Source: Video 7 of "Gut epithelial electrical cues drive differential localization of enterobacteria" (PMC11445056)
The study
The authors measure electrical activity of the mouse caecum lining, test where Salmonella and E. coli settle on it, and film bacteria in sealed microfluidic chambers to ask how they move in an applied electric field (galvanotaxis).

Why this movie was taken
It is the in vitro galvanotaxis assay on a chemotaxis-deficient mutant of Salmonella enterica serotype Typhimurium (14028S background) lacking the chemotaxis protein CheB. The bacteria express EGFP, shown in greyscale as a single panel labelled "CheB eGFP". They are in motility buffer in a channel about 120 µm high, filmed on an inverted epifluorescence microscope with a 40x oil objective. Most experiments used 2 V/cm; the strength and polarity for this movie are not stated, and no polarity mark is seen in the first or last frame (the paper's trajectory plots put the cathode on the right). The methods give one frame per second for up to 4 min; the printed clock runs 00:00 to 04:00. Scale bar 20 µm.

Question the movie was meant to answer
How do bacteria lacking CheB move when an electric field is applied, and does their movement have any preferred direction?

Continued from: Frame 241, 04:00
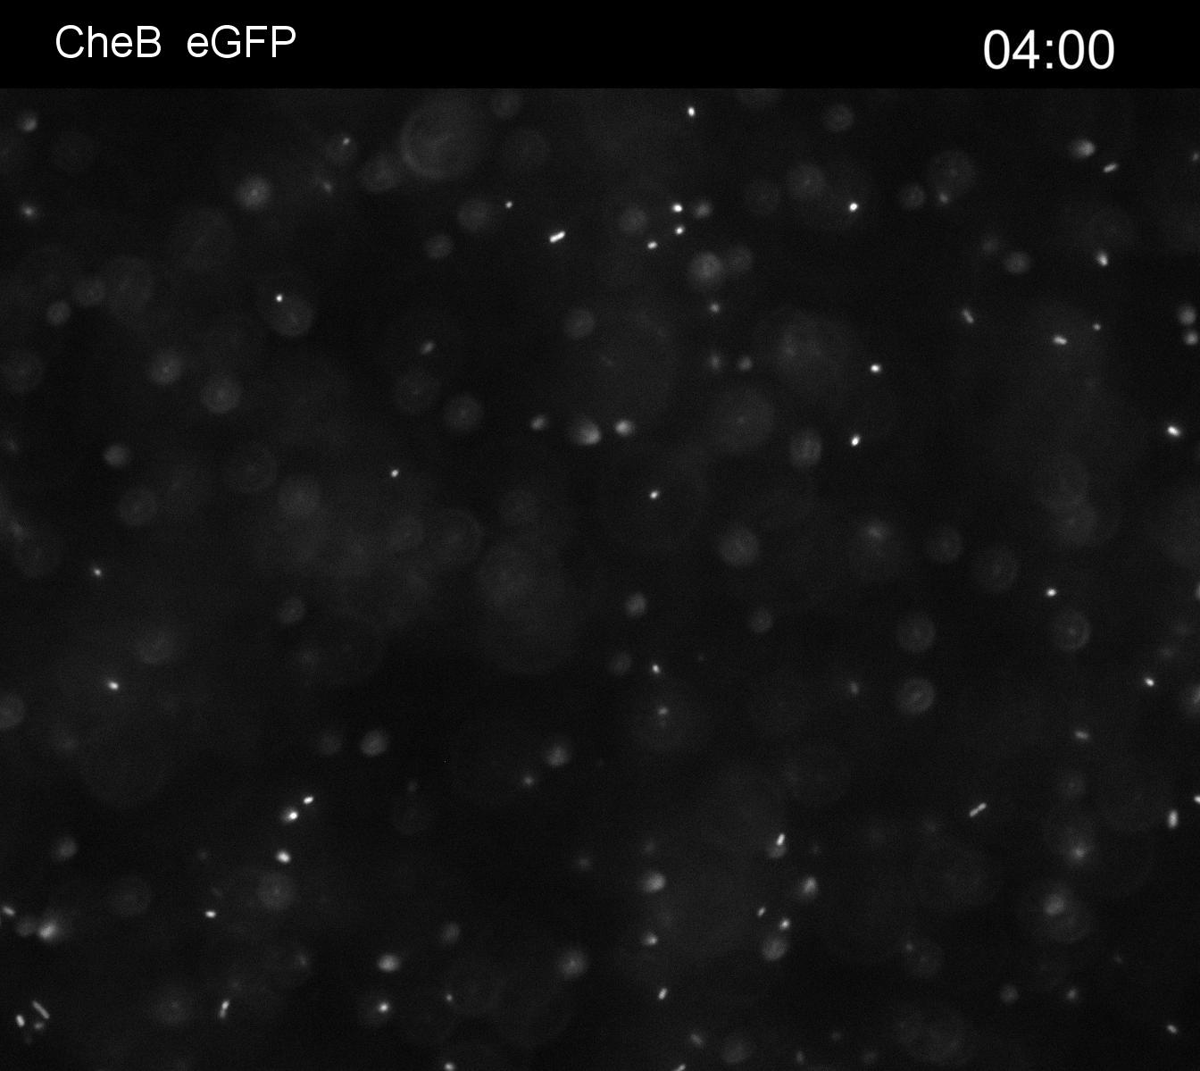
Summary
In Salmonella, CheB resets chemoreceptors by removing methyl groups. Without it, other work predicts excessive CheY-P and frequent tumbling by otherwise working motors. For the first minute, with no polarity mark, most cells wandered like Brownian particles (diffusion coefficient about 0.2 µm²/s) and shared no heading. Between 00:59 and 01:00 they began to move together toward the cathode, then on the left, averaging about 12 µm/s, with most cells at 8 to 15 µm/s. Just after 01:59 they reversed in a fraction of a second toward the new, right-hand cathode and moved at the same average rate. Drift stayed near 11 to 12 µm/s until 02:57, slowed over two seconds, and stopped about 02:59; the mark was gone from 03:01. The same Brownian wandering lasted to 04:00. Throughout, rods kept varied orientations and did not collect at the cathode. Such prompt, reversible movement, without extra sideways scatter, suits passive electrokinetic carriage: electroosmotic flow, probably set against electrophoresis of the cell surface. Active steering is unlikely but not excluded.

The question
CheB-deficient bacteria move toward the cathode while the field is on, and show no shared direction without it. The movie answers direction clearly, since almost every second from 01:00 to 01:59 shows leftward cathodal movement, every second from 02:00 to 02:59 shows rightward cathodal movement, and neither flanking minute shows drift. CheB-dependent adaptation is therefore not required for the bias. The paper's companion movie of S. Typhimurium not labelled as a mutant shows the same cathodal direction and reversal, so CheB loss does not change direction. The movie answers only partly how cells move: most look undriven without the field, yet it has no non-motile control of this strain and does not state field strength.

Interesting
First, cells keep moving cathodeward while turning from oblique to across the field or nearly end-on, and they scatter sideways no more than in Brownian motion. The slight excess of rods seen along the field can be explained by motion blur. Transport is therefore probably passive (fairly confident). Killed cells and flagella-less or motor-paralysed mutants kept in suspension, in coated and uncoated channels, would test this.

Second, neighbouring cells differ nearly twofold in speed, and those followed through the reversal largely keep their own speed. Focus explains little of it, so lasting differences such as surface charge are a plausible cause (spread certain, cause uncertain). In the paper's companion movies, E. coli moves to the anode while Salmonella in the same channel moves to the cathode, and beads creep cathodeward at only about 0.5 µm/s, so a common flow alone cannot set the net movement. Measuring each strain's electrophoretic mobility and the flow with neutral tracers would separate the two.

Third, with the field off, about 1% of sharp cells appear and vanish within a second, as from 03:59 to 04:00, and may be a motile minority (low confidence). Flagellar labelling with fast imaging, comparing wild type, the mutant and a *cheB*-complemented strain, would show whether the motors run and whether losing CheB shortens runs.

